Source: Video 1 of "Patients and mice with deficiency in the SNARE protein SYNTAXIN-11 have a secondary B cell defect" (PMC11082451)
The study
The authors examine patients and mice lacking SYNTAXIN-11 (STX11), a membrane-fusion protein known from cytotoxic lymphocytes, and ask whether it has a role in antibody responses, in B cells and in the CD4 T cells that help them.

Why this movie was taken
It is part of the work on how STX11 moves inside CD4 T cells. A day 5 effector wild-type mouse CD4 T cell was electroporated with Stx11-mNeonGreen (shown cyan) and Rab11-mCherry (magenta; RAB11 labels recycling endosomes). It was placed on a coverslip coated with anti-CD3 antibody, which stands in for a partner cell so that a synapse can form on the glass, and was perfused with 10 mM calcium. Live TIRF microscopy shows only fluorescence close to the glass. The two colours were excited in turn at room temperature; acquisition was 10 Hz, with cells imaged for 8 min. The file plays at 100 frames per second, and no clock is printed. Single panel, scale bar 2 µm.

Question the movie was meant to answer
Where are STX11 and RAB11 near the contact surface over time, do they share structures, and how do those structures behave there?

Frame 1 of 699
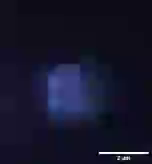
A CD4 effector T cell is pressing a synapse-like contact onto anti-CD3 glass, where its T cell receptors are engaged as they would be by a B cell. In T cells generally, such signalling raises calcium, remodels actin and draws the centrosome with its recycling endosomes toward the contact. RAB11 on those endosomes helps route cargo back to the surface. STX11 is an unusual SNARE, held on membranes by lipid-modified cysteines rather than a transmembrane helix in NK cells [PMC4049605]. In cytotoxic T cells it helps lytic granules fuse, and recycling endosomes are reported to carry it to the synapse and fuse there [PMC5241346], although endogenous STX11 is already found on the plasma membrane [PMC4791091]. A helper cell could use similar machinery to deliver help to B cells, and the movie asks whether STX11 travels with RAB11 here. The external calcium should sustain influx through store-operated channels.

At the start the cell has already attached: STX11 and RAB11 signal together covers roughly 3 by 2.8 µm by the printed bar, the size of a whole contact rather than of one endosome. Compression has merged everything inside it into blocks, so neither single endosomes nor the overlap of the two proteins can be judged yet.

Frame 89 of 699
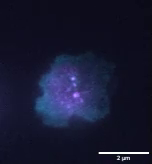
STX11 is present in two places in this T cell: spread over the membrane of the contact, out to its lobed edges, and concentrated with RAB11 in a few bright central compartments. The diffuse pool fits a lipid-anchored SNARE already on the plasma membrane, while RAB11 stays mostly in the interior, leaving the margin rich in STX11. The contact spreads modestly, by about a quarter in area to a little over 3 µm across, probably as actin pushes the margin outward beneath engaged receptors.

One central compartment changes abruptly. It is bright and RAB11-rich until about frame 60, then loses more than half of its RAB11 within about four frames while its STX11 flares briefly and leaves a smaller, STX11-richer spot in place. Fusion could do this, since RAB11 would come off as STX11 joins the flat membrane nearest the glass. RAB11 release without fusion, or one of two overlapping vesicles leaving, would look similar.

The neighbours change more slowly. The spot above it gains both proteins, and the one below moves up toward the line and becomes the largest, still RAB11-rich, as a small companion dims. A thin process about 0.5 µm long projects from the largest near the end, perhaps a recycling tubule, though a fast vesicle's track could look similar.

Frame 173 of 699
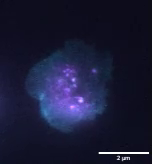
The T cell is rapidly enlarging its contact, by about 40% in area, while bringing more RAB11 endosomes close to it. Broad, thin lobes advance at the upper margin and upper left, and the lower notch fills, while the lower-left lobe draws in slightly and keeps an STX11-rich edge. Actin-driven protrusion outweighing local retraction probably explains this, with the STX11 there marking folded or more closely apposed membrane.

Inside, the upper pair of compartments stays put, suggesting tethering, while further RAB11 puncta resolve above and beside it. One carrying both proteins gradually becomes clear near the far margin and remains, so delivery is not only central. The large lower compartment gains relative STX11 signal, so it no longer looks RAB11-rich, and develops a curved extension, perhaps a tubule or a clustered neighbour. Its earlier thin process was short-lived. Another bright endosome appears nearby at about frame 155 and is gone by about frame 170, losing both proteins without leaving an STX11 spot. That differs from the earlier abrupt RAB11 loss, so movement or withdrawal from the TIRF field is likelier than fusion. A neighbouring spot ends RAB11-dominated, though movement between the alternating exposures could also separate the signals.

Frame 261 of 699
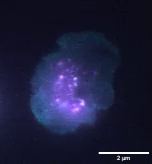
The T cell is shifting its contact toward the upper right while more recycling endosomes settle near the membrane. A thin lobe pushes up and right, mostly early on, and the upper-left lobe later draws in. The lower-left margin re-expands and erases its notch as the STX11-rich rim there broadens and softens. That fits folded or loosely held membrane flattening onto the glass, probably through local actin turnover, though diffusion of STX11 would look similar.

Two endosomes sharpen on the left of the RAB11 zone, the upper one out of a hazy patch, and seem to gain RAB11 relative to STX11. This gradual onset suggests approach or clustering more than rapid arrival. The STX11-rich pair and the hooked lower compartment persist, supporting tethering, and the RAB11-dominated spot beside the hook grows into an elongated cluster. The isolated endosome near the far margin fades slowly without a visible burst, so withdrawal or loss of cargo is likelier than abrupt full fusion. Few endosomes enter the advancing lobe, so delivery there is not obviously driving its spread.

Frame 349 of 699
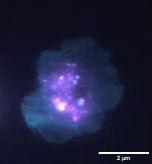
The T cell is converting several mixed endosomes into STX11-rich spots, one after another and abruptly. At about frame 309 the endosome left of the tethered pair flares in STX11, to roughly twice its earlier contrast, and loses close to half of its RAB11 over the next few frames; the flare then subsides over about 20 frames. The upper member of the pair drops RAB11 at about frame 313 without a flare. The hooked compartment, which has compacted, flares at 321 with a short-lived STX11 halo, and by 323 has lost about half of its RAB11, keeping it mainly along its upper side.

Bleaching or a colour-balance drift would not pick out single spots at different moments. Fusion with the plasma membrane fits well: STX11 moves into the brightest part of the TIRF field while RAB11, only attached to the outside, comes away. In cytotoxic T cells, recycling endosomes deliver STX11 this way and leave STX11 clusters in the synaptic membrane [PMC5241346], so STX11 that stays compact does not rule fusion out. Local RAB11 release without fusion, or vesicles parting, remains possible.

Elsewhere the elongated cluster condenses into a RAB11-dominated spot, and the hazy patch at lower left progressively brightens into a large cluster rich in both proteins, probably by endosome clustering or closer approach. The lower and left lobes advance as the upper-right margin retracts, and STX11 intensifies at the lower-left edge with little RAB11, favouring folded or closely apposed membrane.

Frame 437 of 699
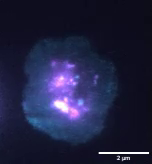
The T cell is concentrating its recycling endosomes into two adjoining clusters while its STX11-rich compartments stay separate. The lower-left cluster, rich in both proteins, steadily brightens and lengthens. Beside it, several RAB11-dominated spots draw together early on into one larger, still RAB11-dominated body, and a RAB11-rich cluster also builds higher up. The compact STX11 compartments nearby do not brighten, so a general focus or illumination change is unlikely; transport toward the centrosome or closer approach to the membrane probably explains the build-up. Saturation hides any sorting within the brightest cluster.

The formerly hooked compartment abruptly loses its bordering RAB11 spot at about frame 370. STX11 flares there just as the RAB11 goes, by about a fifth, then settles into a compact, slightly dimmer body. This repeats the earlier pairing of an STX11 flare with RAB11 loss, so a second fusion at the same site is plausible; a vesicle simply leaving should not brighten STX11, though loss of RAB11 without fusion is not excluded.

A short chain of puncta or a tubule appears gradually midway toward the far margin from about frame 385 and remains, consistent with arrival near the membrane. The contact rounds up as its left notch fills and its right margin retracts.

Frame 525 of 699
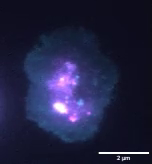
The T cell is breaking up the adjoining endosome clusters it had gathered, so they were neighbours rather than one merged organelle. The cluster rich in both proteins compacts into an oval, while the RAB11-dominated body draws away toward the lower margin and shrinks. A short projection above the oval detaches, moves off and resolves into small, dim puncta, as expected if carriers or tubules leave a recycling compartment, though separation of clustered vesicles would look the same. A small RAB11-rich spot gradually sharpens at the lower right.

The chain toward the far margin bends, then loses nearly all its RAB11 between frames 497 and 501. Its STX11 outlasts the RAB11 as a single compact spot that fades over the next several frames to a faint remnant. Withdrawal from the membrane should dim both proteins together, so fusion that leaves STX11 behind is the likelier reading. No strong flare or spreading cloud accompanies it, so RAB11 release without fusion remains possible. The two compact STX11 compartments stay put, as tethered vesicles or membrane-held STX11 clusters would.

The upper margin advances as the lower-left edge retracts and loses its STX11-rich patch, supporting local membrane folding or apposition rather than a stable STX11 domain.

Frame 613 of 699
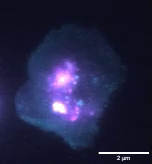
The T cell is pushing a broad new lobe out at the lower left while building up the recycling endosomes in its upper central cluster. The lobe extends steadily as the upper-left margin draws in, so adhesion and actin protrusion are probably being redistributed around the rim. An STX11-rich band re-forms late along the lobe's lower edge without RAB11, again favouring folded or closely apposed membrane over local endosome delivery.

The upper cluster gradually brightens and rounds up while the two compact STX11 compartments stay in place and change little, which points to local endosome gathering or closer approach. The saturated oval also holds its position. The RAB11-dominated body near the lower margin stretches, then curves up toward the lower STX11 compartment as a beaded arc, either a tubule or a row of vesicles; contact between them is not resolved. The small RAB11 spot beyond it dims and drifts outward.

A faint, STX11-rich remnant stays where the far chain lost its RAB11. A vesicle that had withdrawn should leave nothing, so this fits STX11 left as a cluster in the plasma membrane, or a few STX11 vesicles without RAB11.

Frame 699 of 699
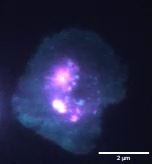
The T cell finishes by redistributing its contact again while its main endosome clusters hold their places. The left notch fills, and a bay deepens at the lower right as the lobe above it extends downward, so adhesion is still being remodelled locally. The STX11-rich band along the lower left broadens into a wedge without matching RAB11, as expected if folded membrane flattens, though STX11 diffusion remains possible.

The beaded arc breaks up by about frame 640 into a compact RAB11-dominated body and separate small puncta, favouring a row of vesicles or a fragmenting tubule over a stable connection. The saturated oval lengthens, perhaps because it contains more than one body. Toward the far margin, the STX11 remnant splits into a few dim, mostly STX11-rich puncta, as a membrane cluster or small vesicle group would when it disperses; this does not say whether the chain had fused.

Both compact STX11 compartments persist to the end with little RAB11. Each arose when a mixed endosome abruptly lost its RAB11, so sharing of the two proteins is partial and ends suddenly at some sites. Fusion is the likeliest cause there, but nothing in the movie reports membrane merging directly.

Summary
A CD4 T cell engaging anti-CD3 spreads its contact while gathering recycling endosomes beneath it. I give frames because file timing is ambiguous: 699 frames is about 70 s if each is one 10 Hz step, longer if frames were skipped. STX11 occupies two pools, diffuse across the contact membrane (as expected for a lipid-anchored SNARE on the plasma membrane) and compact in compartments near it. RAB11 stays mainly inside.

The contact grows about 2.6-fold in area, from roughly 3 µm across (frame 13) to about 5 µm (frame 699), fastest before frame 261, with lobes advancing and retracting, probably through actin and adhesion turnover. Sizes follow the printed bar and may be underestimates, since some puncta would be narrower than diffraction allows; ratios are unaffected. Near-membrane RAB11 rises about fourfold and STX11 somewhat less, while diffuse STX11 at the rim stays level, so the gain is local build-up. A lower-left cluster rich in both proteins builds from about frame 285 and saturates; adjoining clusters then separate (437–525), and the upper cluster brightens to the end, consistent with endosome gathering or approach, which in T cells often follows centrosome movement.

At several sites, mixed endosomes abruptly lose RAB11 while STX11 remains (frames 61, 309, 313, 321, 370, 497–501). Two of these become compact STX11 compartments that persist to the end.

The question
The movie answers partly. STX11 lies both across the contact membrane and in central compartments, whereas RAB11 is largely confined to the endosome zone (frames 89 and 173). They coincide in many puncta and the lower-left cluster, but not everywhere. Many structures stay put; others cluster, separate or fade. A distinct group switches: RAB11 falls within a few frames, STX11 flares clearly at 309, 321 and 369 and weakly at 61, and an STX11 spot is left. Comparably strong loss of STX11 with RAB11 retained was not found. This fits RAB11 endosomes fusing and leaving STX11 in the contact membrane, as described for cytotoxic T cells [PMC5241346].

It is not proof. RAB11 may detach without fusion, vesicles may part, and nothing here reports cargo release. Diffraction, saturation and alternating exposures limit the claim of shared vesicles. This is one cell expressing introduced proteins: terminal tags mislocalised STX11 in another cell type [PMC13679927], and endogenous STX11 in cytotoxic T cells lies on the plasma membrane rather than on vesicles [PMC4791091]. The opening frames are too compressed to use.

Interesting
First, the RAB11-to-STX11 switches. Confidence is high that they are abrupt and local, moderate that they are fusion. Loss of mCherry could also unquench nearby mNeonGreen and produce the flare. Simultaneous two-colour TIRF with a pH-sensitive luminal cargo would test fusion, and VAMP8 loss should reduce the switches if the cytotoxic T cell pathway operates here. In the companion RAB7 movie, one other cell, near-membrane signal stays roughly flat and switches of this strength were not found.

Second, an STX11-rich patch recurs at the lower-left margin without matching RAB11 (frames 173, 349, 699). Folded or closely apposed membrane is likelier than a specific SNARE domain; confidence is moderate. An inert lipid-anchored reporter should match it if so. Polarised TIRF or interference imaging would test geometry.

Third, the upper cluster becomes bright with faint ray-like extensions by frame 699, perhaps endosomes gathering on microtubules around the centrosome. Confidence is low, since glare could make rays. Labelled centrin and tubulin would test this, and acute nocodazole should disperse the cluster if microtubules hold it.

